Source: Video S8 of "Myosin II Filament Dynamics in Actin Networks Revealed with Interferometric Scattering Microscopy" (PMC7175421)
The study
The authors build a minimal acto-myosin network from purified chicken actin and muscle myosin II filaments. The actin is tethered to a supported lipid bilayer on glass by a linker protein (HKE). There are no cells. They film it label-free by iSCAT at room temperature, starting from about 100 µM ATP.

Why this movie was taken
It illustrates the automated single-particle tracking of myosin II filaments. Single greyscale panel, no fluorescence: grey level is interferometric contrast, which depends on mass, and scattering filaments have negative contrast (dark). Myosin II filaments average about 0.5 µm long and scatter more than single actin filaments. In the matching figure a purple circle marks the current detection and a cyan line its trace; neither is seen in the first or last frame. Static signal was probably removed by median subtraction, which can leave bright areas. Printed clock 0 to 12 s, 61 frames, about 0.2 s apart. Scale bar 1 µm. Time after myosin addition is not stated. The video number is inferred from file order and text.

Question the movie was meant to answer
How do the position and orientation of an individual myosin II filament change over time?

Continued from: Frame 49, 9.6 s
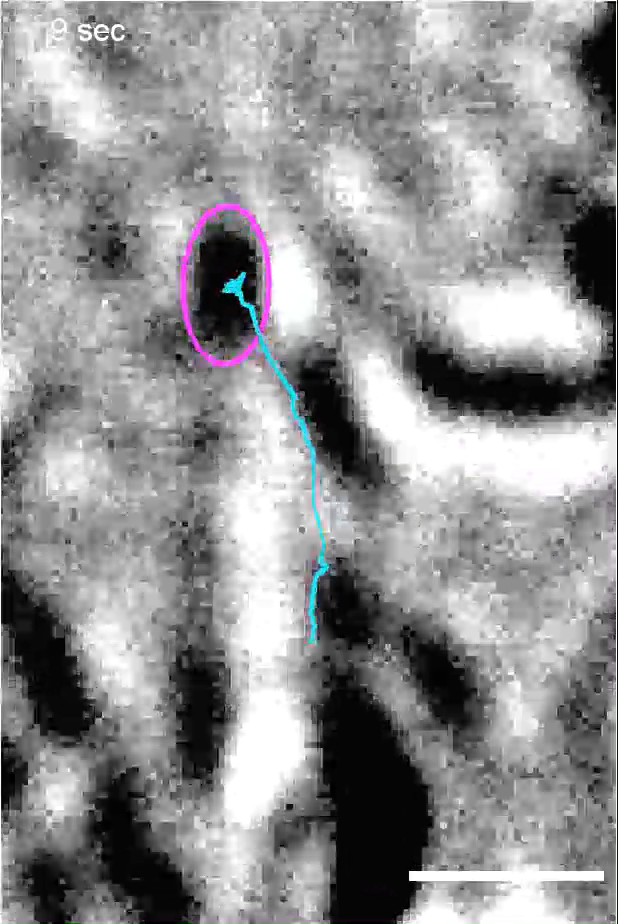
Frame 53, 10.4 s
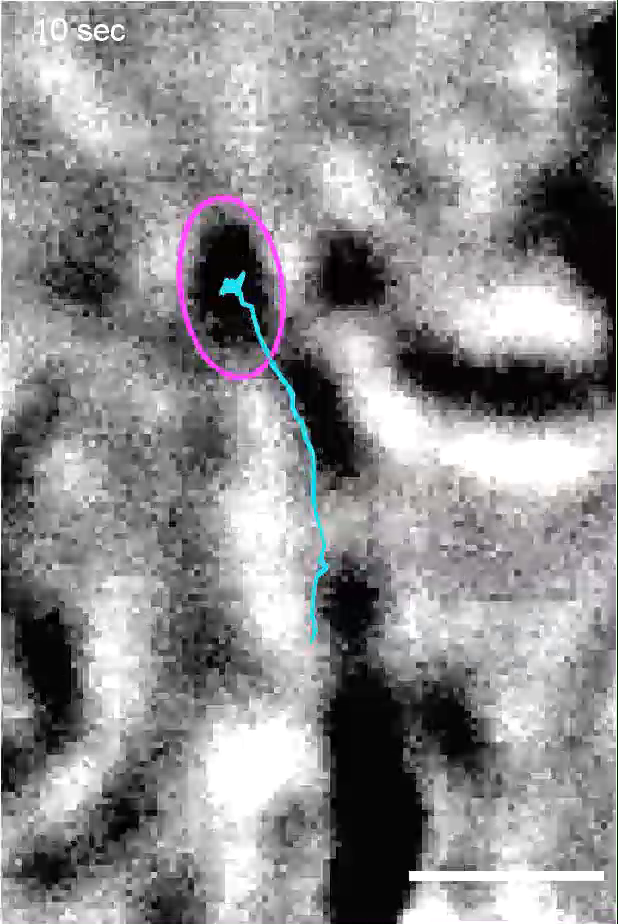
The tracked myosin filament stays stalled, and its apparent rotation is again mostly a fitting problem. Its centre barely moves, yet the fit lengthens and tilts at 10.2 s as weak scatter darkens at its rear, then leans slightly the other way by 10.4 s while the dense core stays near upright. Opposing pulls or slowly cycling heads could hold it there. The filament behind it also barely moves.

At 10.4 s a compact body appears about 0.6 µm to its side, where only the faint end of the curved band lay 0.2 s earlier. A myosin filament has probably landed there, although abrupt movement of the band's end could contribute.

On the left, turnover dominates: the oblique rod is lost by 9.8 s, and the narrow upright one fades into diffuse scatter by 10.4 s, probably through detachment. A faint rod then appears at the opposite tilt, its identity unknown. The rod beside the crowded mass slides about 0.2 µm further by 10.0 s, then slows and weakens against its flank.

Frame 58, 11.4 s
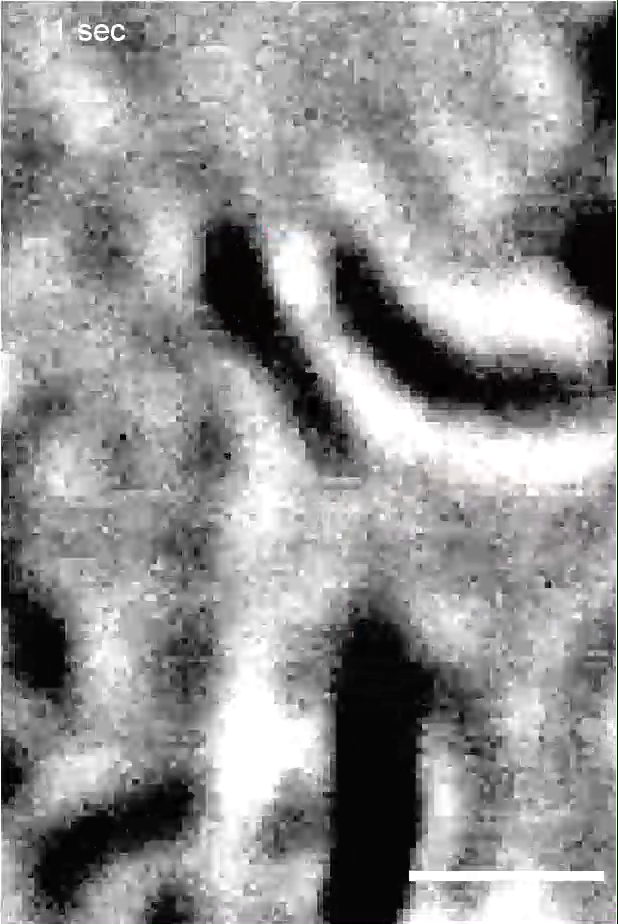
The tracked myosin filament has not left its site, but tracking has ended. Its last marked position at 10.8 s is still inside the stall. From 11.0 s, with the marker gone, its dense body joins end-to-end with the filament behind it, forming a continuous band by 11.4 s. The detector probably could no longer separate them, so the lost track should not be read as unbinding. The compact body beside it joins the curved band by 10.8 s, making the movement of the band's end a stronger alternative to a new landing.

On the left, a rod about 0.6 µm long appears abruptly at 10.6 s, probably a myosin filament landing. It starts slowly, then its rear end travels roughly 0.8 µm in 0.6 s along the earlier left-hand route, turning until it joins a compact body ahead. Heads probably engaged a favourably oriented actin track, although rotation adds to the apparent speed.

The crowded mass reaches the site of the compact remnant by 11.4 s, perhaps by a filament sliding out or the remnant merging.

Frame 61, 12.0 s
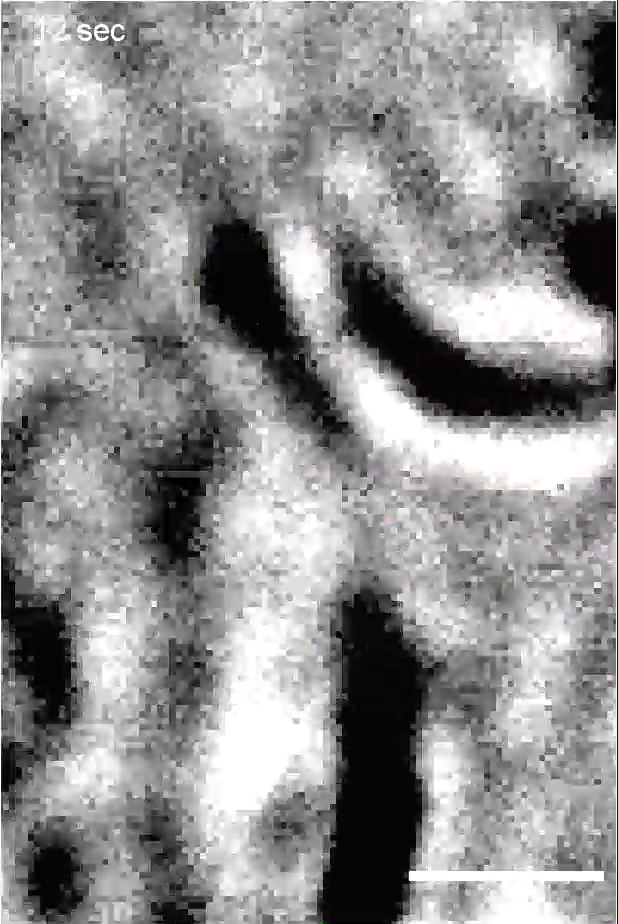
New myosin filaments keep binding and quickly rearranging on the left, while the stalled ones hold their sites. A rod about 0.5 µm long appears abruptly at 11.6 s, probably landing from solution. It shifts about 0.45 µm in 0.4 s, partly sideways, blurring at 11.8 s and tilting the opposite way by 12.0 s. That suits a loosely held filament releasing and recapturing actin better than steady walking, though replacement by another filament is possible.

The joined left-hand rod shortens from about 0.9 to 0.35 µm as its rear draws in toward the compact body. The incoming filament probably slid over its neighbour, then one detached or tilted up, because the final body is small.

The formerly tracked filament's dense front stays put and broadens while the joined rear thins, perhaps as the follower overlaps it. Overall, the movie showed a myosin filament walking at variable speed, turning, then stalling; late angles remain unreliable.

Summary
This cell-free system couples bipolar muscle myosin filaments to actin tethered on a lipid bilayer. Many briefly binding heads take turns pulling toward actin barbed ends. A filament can therefore walk, turn when its ends probably engage different actin filaments, or stall under opposing pulls or slowly cycling heads; the actin itself is mostly unresolved. From 0 to 1.8 s a central filament walked at about 0.6–0.7 µm/s and swivelled, then halted by about 3.6 s. By 2.8 s the tracked filament had walked out of a crowded mass. It travelled about 1.8 µm net by 6.6 s, at roughly 0.2–0.9 µm/s, turning on the way and retracing part of the central filament's route. Meanwhile, left-hand filaments moved the opposite way. The tracked filament closed on the halted leader, stalled from about 6.6 s, and stayed stalled after the leader left its site, until tracking ended after 10.8 s, when it merged with the filament behind it. Nearby filaments kept appearing and disappearing until 12 s, some probably by binding and detaching, others by fast sliding, and the crowded mass extended along the start of the track.

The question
Partly answered: one myosin filament's position is clear, its orientation only during travel. The filament moved directionally along a gently bending path (2.8–6.6 s), at 0.5–0.6 µm/s from 3.4 to 4.2 s and 0.8–0.9 µm/s near 5.6–5.8 s, then stayed within about 0.1–0.2 µm (7.4–10.8 s). While it travelled, its axis swung about 35° between 3.0 and 3.6 s, held steady near 4.2 s, tipped toward its new heading, furthest at 5.4 s, then swung partly back by 5.8 s, staying roughly aligned with its path. Later rotations, notably around 9.6 and 10.2 s, are mostly fitting errors from weak neighbours. Before about 2 s and after 10.8 s it has no track, and one trajectory cannot establish typical behaviour.

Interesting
1. Filaments reused routes in both directions. The tracked filament retraced the central filament's path, within about 0.1 µm, some 5 s later. A left-hand follower retraced its predecessor's path the opposite way. Persistent actin tracks of opposite polarity could explain this. Confidence is moderate for reuse, low for polarity. Test with polarity-marked actin and occupancy maps.

2. Stalling began as the tracked filament closed to about 0.6 µm behind the halted central filament (6.4–6.6 s). That leader then faded back past it, and a filament, probably the same one, settled near the leader's starting place by 8.6 s, yet the stall continued. A traffic jam alone therefore does not explain it; a junction or opposing actin polarity might. Confidence is low, from one encounter. Test by mapping stall sites against labelled actin, varying myosin density and regenerating ATP.

3. Speed and turning were only loosely linked. Some slow steps came with turns (4.4, 5.2, 6.4 s), but the fastest step included a 10° swing back (5.6 s), and steady slow steps occurred near 5.0 and 6.2 s. Over the 23 steps from 2.0 to 6.6 s the rank correlation was weak (about −0.27, not significant), so competing ends remain a guess with low confidence. Test by correlating speed with rotation across many tracks, with labelled actin.

